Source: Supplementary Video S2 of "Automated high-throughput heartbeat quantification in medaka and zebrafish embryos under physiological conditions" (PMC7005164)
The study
The authors film unhatched, randomly oriented, non-anaesthetised medaka and zebrafish embryos in microtiter plates and measure heart rate and rhythm with their own software, HeartBeat. They use two drugs, terfenadine and nifedipine, to test the assay.

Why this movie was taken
It is a representative example of a zebrafish embryo (wild-type AB is the stated strain) in 100 µM terfenadine. Embryos in the drug experiment were 32-34 hours post fertilization, inside the chorion, at 28 °C, and filmed every 30 min for 2 h; the time point shown here is not stated. Single panel, label-free bright-field, greyscale, one fixed focal plane, 4x objective. There is no fluorescent marker: the beating heart (atrium and ventricle) is seen only as local changes in grey value. 130 frames; the standard recording is 13 frames per second for about 10 s, which matches the frame count but is not stated for this file. No clock or scale bar.

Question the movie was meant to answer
How does the heart beat, in rate and rhythm, in an embryo exposed to this drug?

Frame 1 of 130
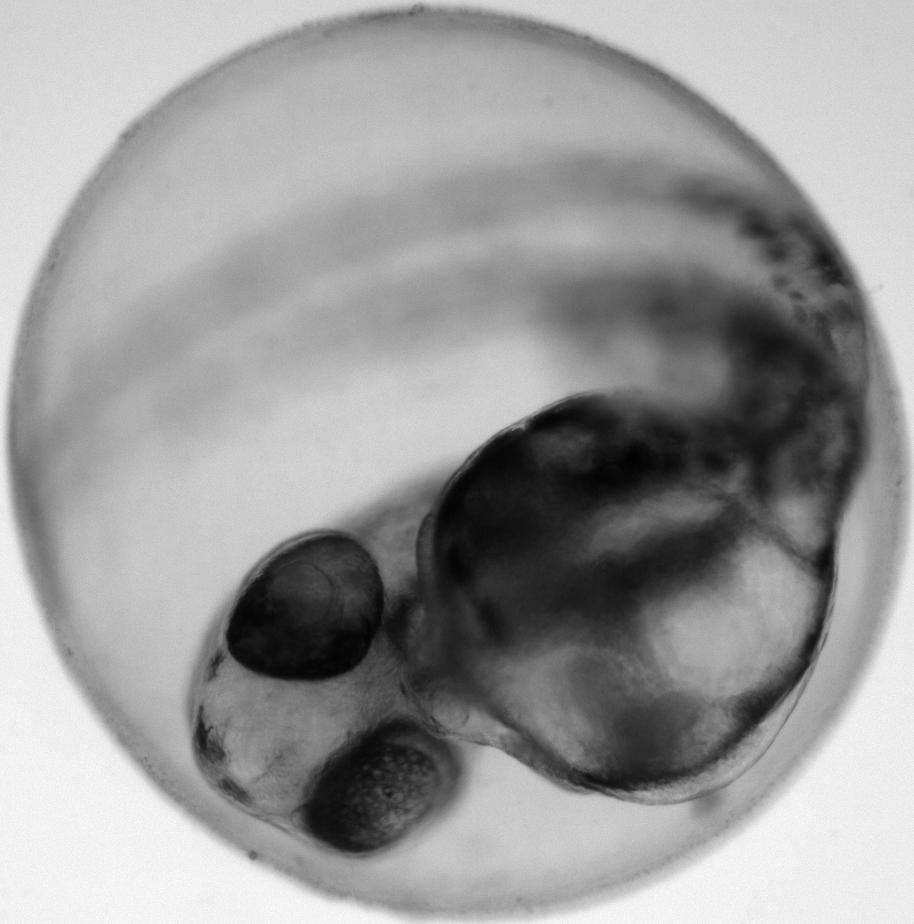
The system is the young heart of a zebrafish embryo still curled inside its chorion: two pigmented eyes mark the head, the trunk and tail arch out of focus, and the heart lies in the pericardial space wedged between head and yolk. A small, thin-walled rounded outline beside the nearer eye is probably part of the heart, though one still cannot tell atrium from ventricle.

In zebrafish, pacemaker cells at the inflow end fire spontaneously, and excitation crosses the atrium, then triggers the ventricle; a clear atrioventricular delay is reported from about 36 hours (PMC8558220), so it may only be emerging here. One atrial beat normally yields one ventricular beat, roughly two per second (106 per minute at 24 hours, 137 at 48; PMC13262856). Each action potential ends as potassium leaves the cardiomyocytes, largely through ERG channels.

Terfenadine blocks those channels, and at high doses calcium and sodium channels too. In explanted zebrafish hearts it prolonged the action potential until only every other stimulus was answered (2:1 block; PMC7844309). The movie tests whether rate and coupling are disturbed here.

For now, the embryo looks intact, with clear head tissue and no obvious gross pericardial swelling. It can survive weak circulation because oxygen still reaches tissues by diffusion, so intact anatomy says little about cardiac function; rhythm must come from later frames.

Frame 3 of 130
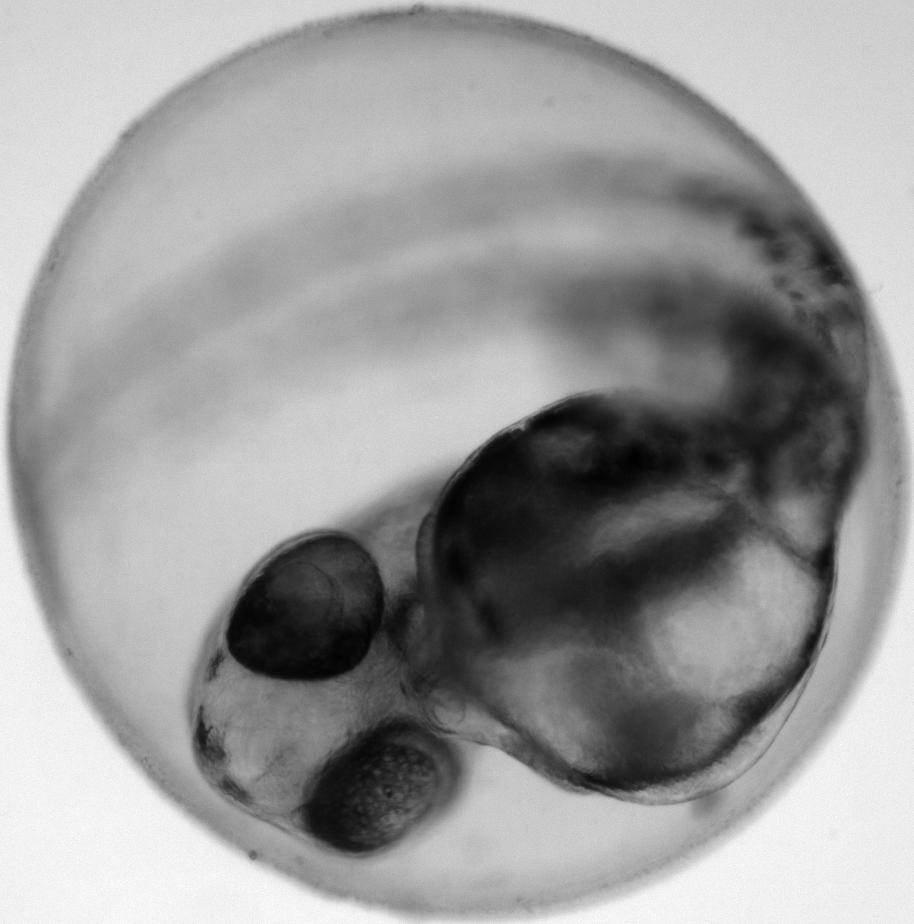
The heart is still beating under terfenadine, so the drug has not stopped it. The thin wall of the chamber beside the nearer eye draws inward to a distinct small loop at frame 2 and has just begun to move out again at frame 3. The eyes, yolk and trunk stay almost still, so the embryo is not twitching; change this fast and local fits heart wall at the contracted end of a stroke. The first step covers more of the stroke than the second, perhaps because a moment was skipped as recording began, so no speed can be taken from it.

Underneath, cardiomyocytes have probably shortened as calcium activated their myofibrils and are starting to relax as it is cleared. The pale oval between the other eye and the yolk also shifts briefly at frame 2. It may belong to the second chamber or be pulled passively by the first; atrium and ventricle cannot yet be assigned. This partial stroke gives neither rate nor atrioventricular coupling, so 2:1 block remains untested.

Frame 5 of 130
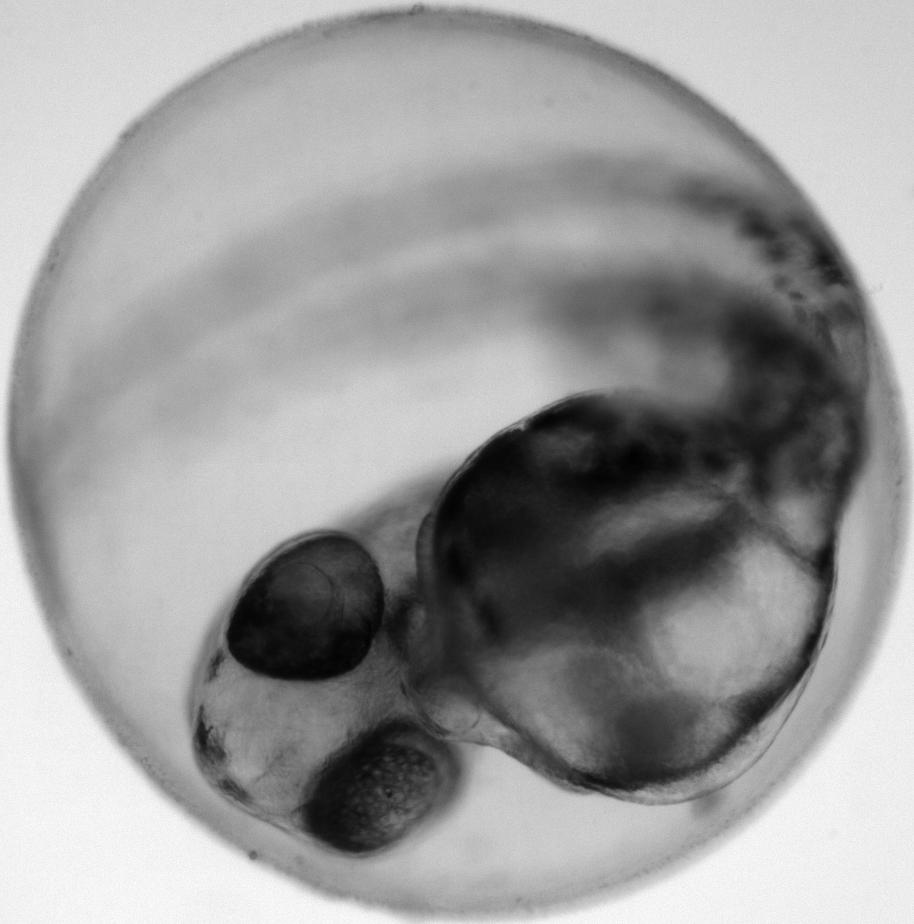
The chamber beside the nearer eye is relaxing and refilling. Its small loop loses definition one frame later, as a fast-moving wall would, then returns as a thin-walled dome about a third wider, filling more of the space between head and yolk, all within about 0.15 s at the standard frame rate. The wall moves outward in both steps, so the small loop at frame 3 was near the contracted end of the stroke, although movement through the focal plane could exaggerate the change.

Underneath, cardiomyocytes are probably clearing calcium, so their myofibrils let go and inflowing blood stretches the wall. Enough calcium handling and repolarisation remain under terfenadine to allow this relaxation, though its speed cannot be judged normal without a control.

The pale oval near the other eye is quiet at frames 3 and 4 and shifts at frame 5, just as the dome becomes wide. That order would fit an atrium topping up a ventricle, but passive tugging is also possible. Neither chamber can be named yet, and no complete cycle has been seen, so rate and coupling remain open.

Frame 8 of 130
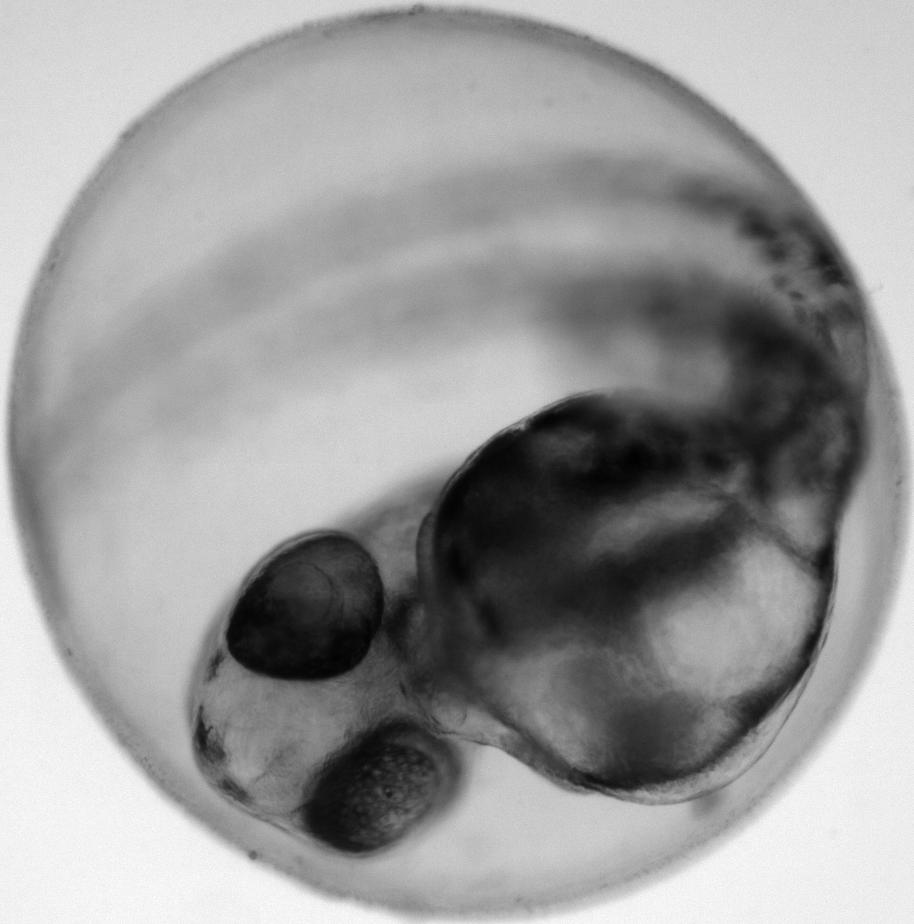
The chamber beside the nearer eye is emptying. Its thin-walled dome stays wide for one more frame, then draws inward at 7 and again at 8, while the eyes and yolk hold almost still. The cardiomyocytes have probably fired a new action potential, with calcium entry driving their myofibrils to shorten, so under terfenadine this chamber has recovered enough excitability to contract.

The stroke is still under way at frame 8: the outline is clearly narrower than the dome but not yet as small as the loop at frame 2. Nothing has repeated so far, and no cycle length can be given. The change from wide to half-emptied takes about 0.15 to 0.2 s at 13 frames per second.

The pale oval near the other eye is displaced while the dome is wide, at 5 and 6, and settles back by 7 as this chamber starts to shrink. An atrium contracting just before its ventricle would give that order, but a single stroke cannot exclude mechanical pulling, and it cannot test block.

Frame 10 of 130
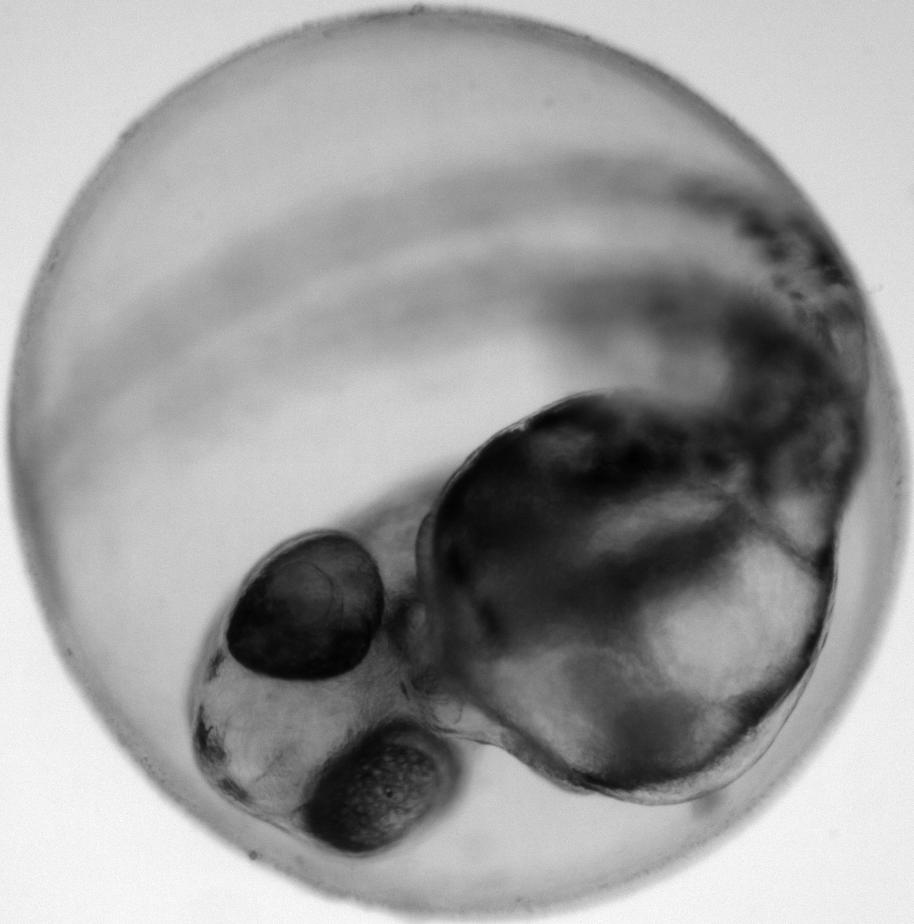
The chamber beside the nearer eye is finishing its contraction. Its wall barely moves from frame 8 to 9, then steps further inward and reaches its smallest outline at frame 10, about a third narrower than the wide dome. Its cardiomyocytes are probably still shortened, with calcium not yet cleared; from widest to smallest the stroke has taken four to five frames, about 0.35 s at the standard rate.

The loop was last this small at frame 2, so one full cycle lasts at least eight frames, or 0.6 s, with some doubt about the first step of the recording.

At the same moment the pale oval by the other eye shifts again, four to five frames after its displacement at 5 and 6. It has therefore moved twice during one stroke of the chamber beside the nearer eye, once when that chamber was widest and once now at its smallest. If the oval is atrial, this second movement would be an extra atrial beat, as 2:1 block would produce; a pull from the contracted chamber could also do it, so more beats are needed.

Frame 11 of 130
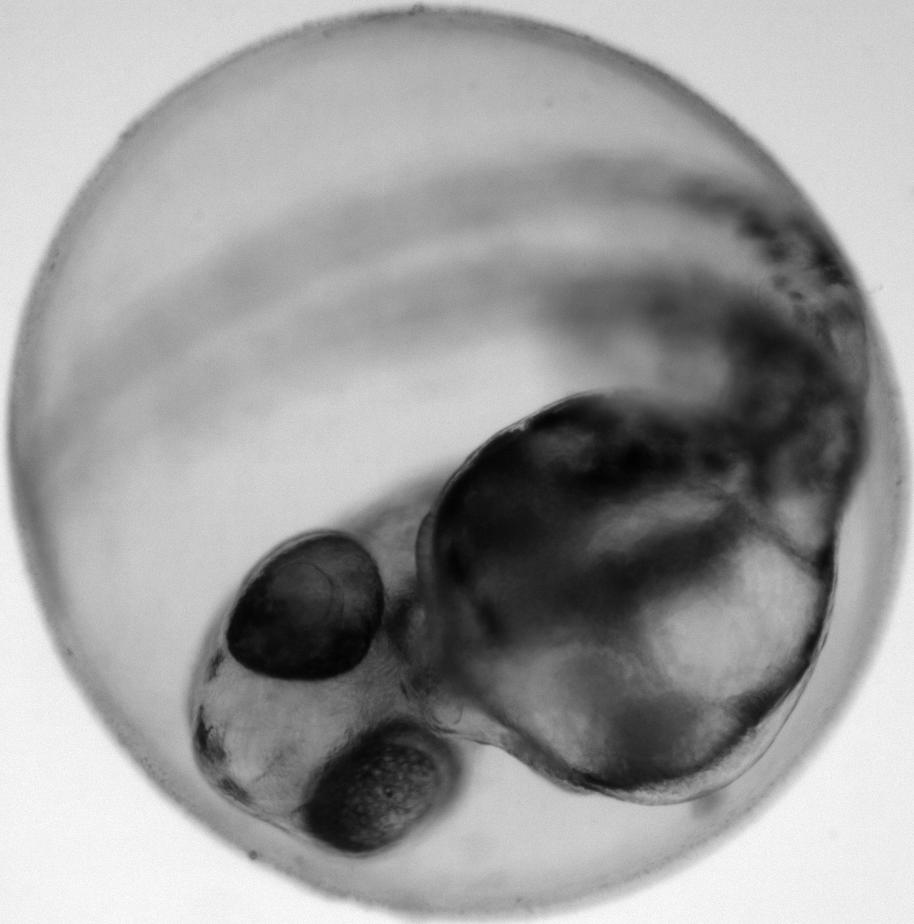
The chamber beside the nearer eye pauses at the end of its contraction. Between frames 10 and 11 its wall hardly moves and the outline stays at its smallest, a curved rim with only the upper part losing definition. Its cardiomyocytes are probably turning from shortening to relaxing, as calcium release ends and clearance takes over; this is the brief moment when the chamber is neither ejecting nor visibly filling.

Whether terfenadine prolongs this contracted state cannot be judged from one frame and without an untreated embryo. Slower repolarisation would keep calcium entry going longer and could do so.

The pale oval by the other eye, displaced at frame 10, is already moving back. Its excursion is short, and it starts to recover while the first chamber stays small. That makes simple pulling by the contracted chamber less likely, since a held pull should last as long as the contraction, but it does not yet settle coupling or block.

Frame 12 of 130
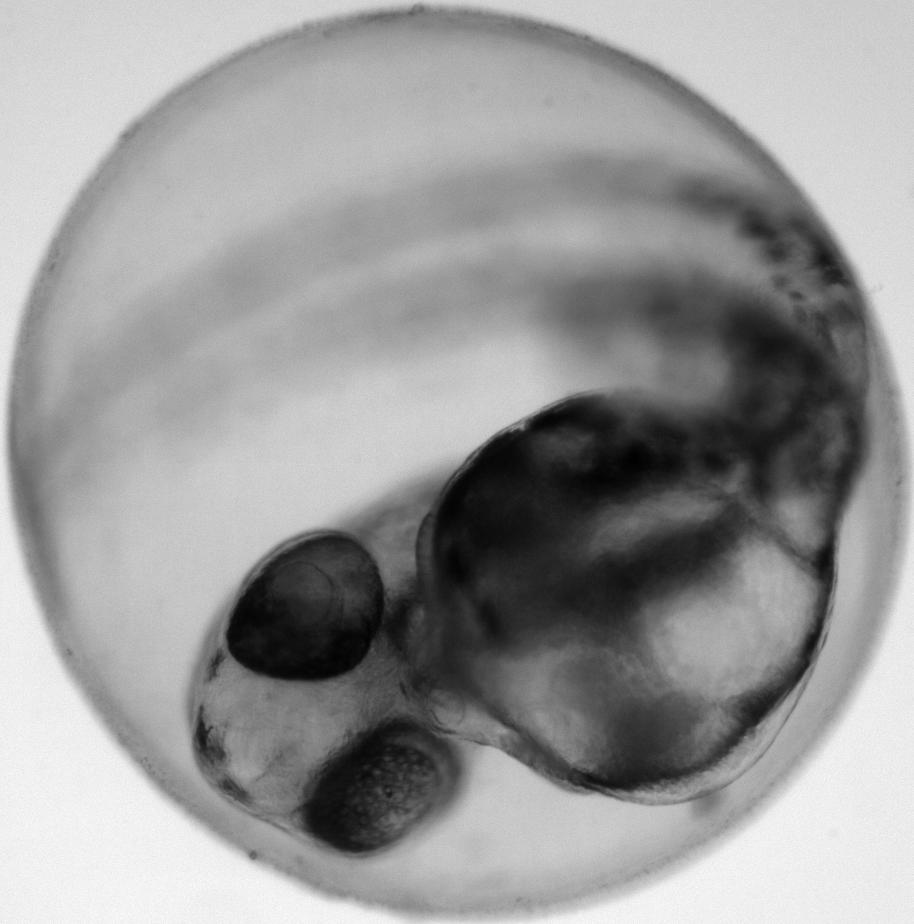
The chamber beside the nearer eye is beginning to relax. In one frame the small rim becomes a more complete, thin-walled loop: the upper part of the wall reappears and the edge facing the yolk moves slightly outward, though the outline is still small. The cardiomyocytes are probably clearing calcium and starting to yield to incoming blood.

The loop now resembles the one at frame 3, which also sat just after the smallest outline. The two are nine frames apart, about 0.7 s at the standard rate, so one beat of this chamber probably takes about that long.

The pale oval by the other eye has returned to rest after its shift at frame 10, while this chamber has only just started to open. The two sites are thus out of step, and the oval completes its excursion faster. One beat is too little evidence for a 2:1 relation under terfenadine, but it fits the second oval movement seen during this contraction.

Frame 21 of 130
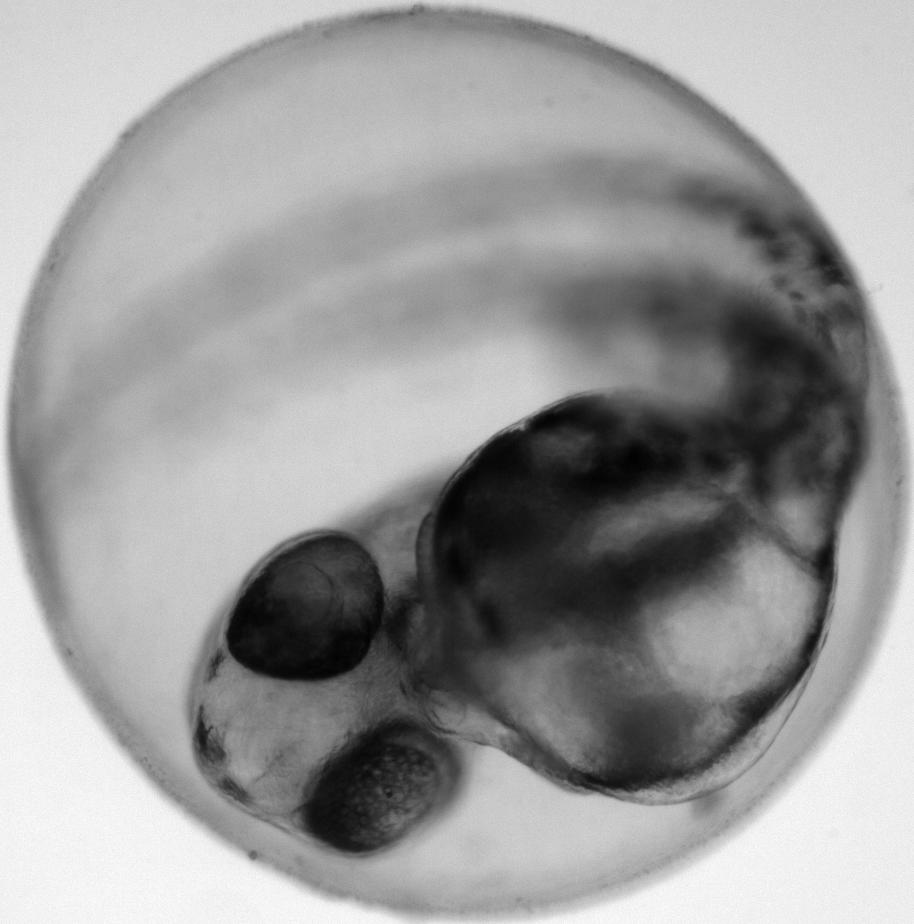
The heart keeps beating under terfenadine, and the chamber beside the nearer eye completes one further cycle. Its loop blurs at 13 as the wall moves outward, is widest at 14 and 15, draws in over the next frames to its smallest at 19, and is reopening at 21. Its cardiomyocytes have been re-excited once. The widest outlines at 5 and 14, and the smallest at 10 and 19, are both nine frames apart, so this chamber beats about every 0.7 s, near 87 per minute if the standard rate applies.

The pale oval by the other eye shifts twice in the same period, when this chamber is widest at 14 and 15 and again when it is smallest at 19, as it did at 5 to 6 and 10. It therefore moves at twice the rate, with its movements about half a cycle apart.

This is what 2:1 block would look like: the slower chamber would be the ventricle, answering every second impulse, and the oval would be atrial or attached to the atrium. Passive pulling at both extremes of the ventricular stroke is the alternative.

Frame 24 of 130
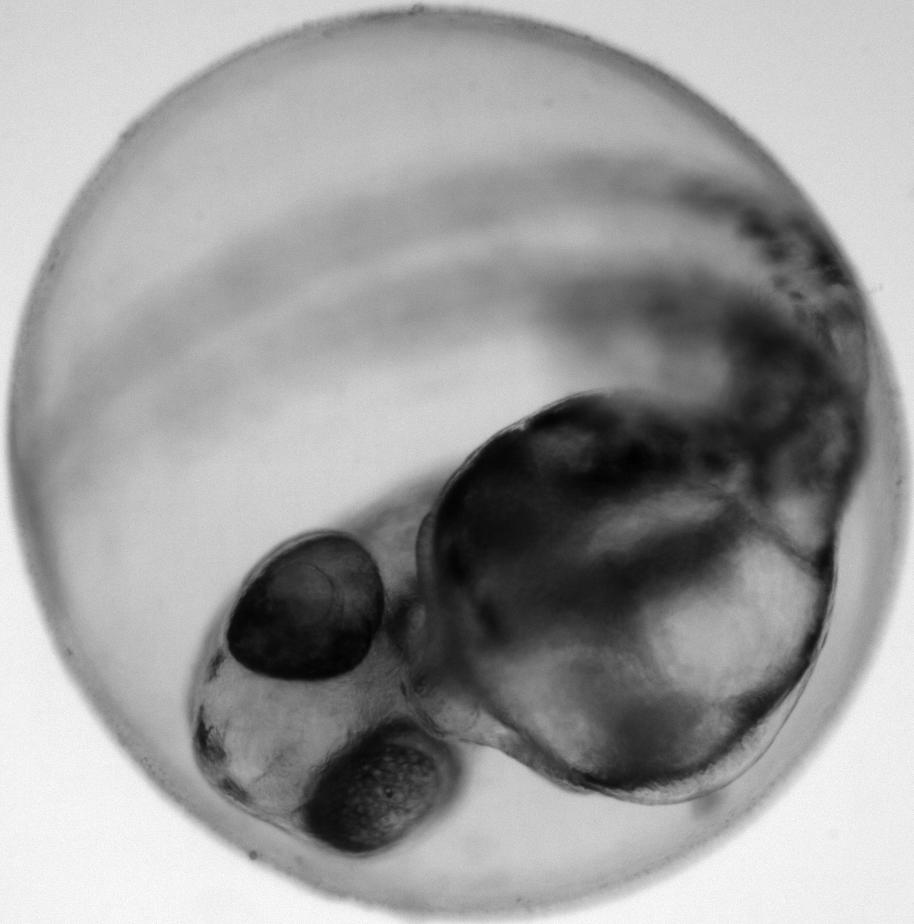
The chamber beside the nearer eye, probably the ventricle, is refilling. Its thin wall, still a fairly small arc at frame 21, blurs at 22 as it moves outward fast, and forms a wide, thin-walled dome at 23 and 24. Its cardiomyocytes have probably cleared calcium and let inflowing blood stretch the wall, so under terfenadine relaxation is still followed by proper filling, although movement through focus could sharpen the edge.

The order repeats frames 3 to 6 and 12 to 15, and the wide dome comes nine frames after the one at 14, so the beat of about 0.7 s holds.

The pale oval by the other eye shifts at 23 and 24, exactly as the dome becomes wide. An atrial contraction here would push the last blood into the ventricle and deliver the impulse that it answers with its next contraction. This is the oval movement one expects in any beat; the test for block is whether another comes before the ventricle next fills.

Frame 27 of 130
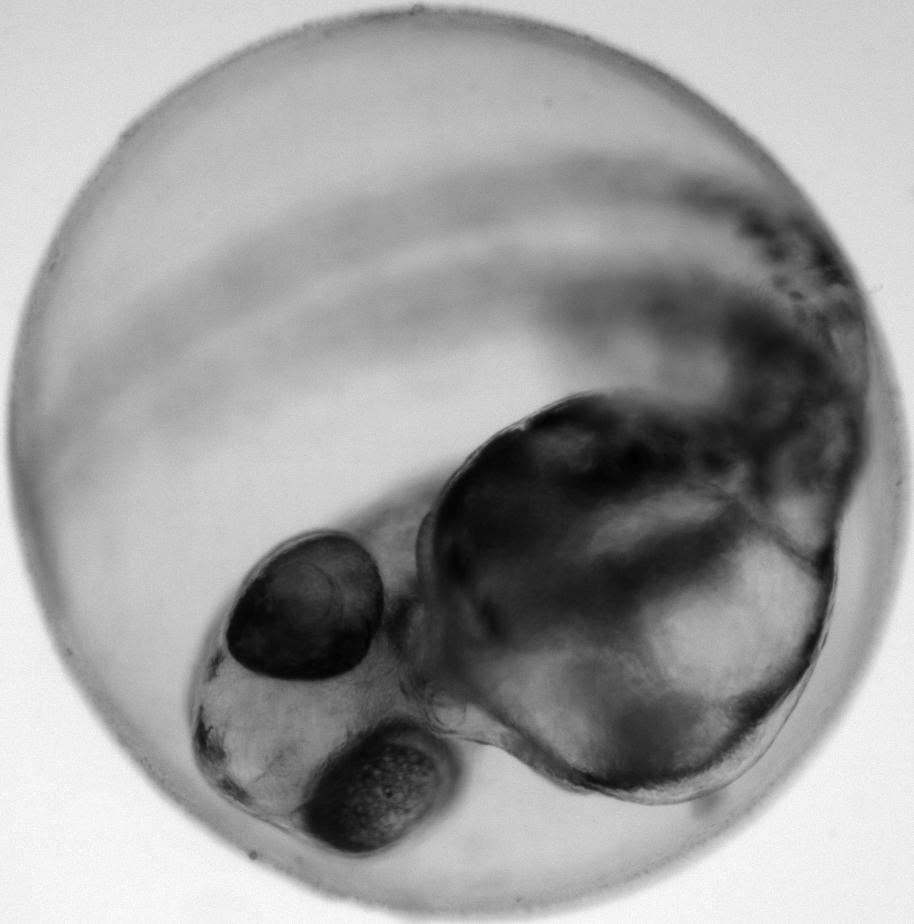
The chamber beside the nearer eye, probably the ventricle, contracts once more, so its cardiomyocytes have been re-excited soon after filling under terfenadine. Its wide dome at frame 24 is already narrower at 25, shrinks to a small outline at 26 and stays there at 27. Calcium entry and myofibril shortening would produce this order, and the eyes and yolk hold almost still, so the wall itself is moving.

The course repeats frames 15 to 18 closely: two fast inward steps, then a short halt with the chamber not quite at its smallest. The beat is reproducible, and nothing suggests a shorter cycle than the nine frames measured so far.

The pale oval by the other eye stays at rest from 25 to 27, while the ventricle empties. It does not simply follow the ventricular wall, which moves most in these frames. That favours an independent movement at that site, as an atrium would make, over passive pulling.

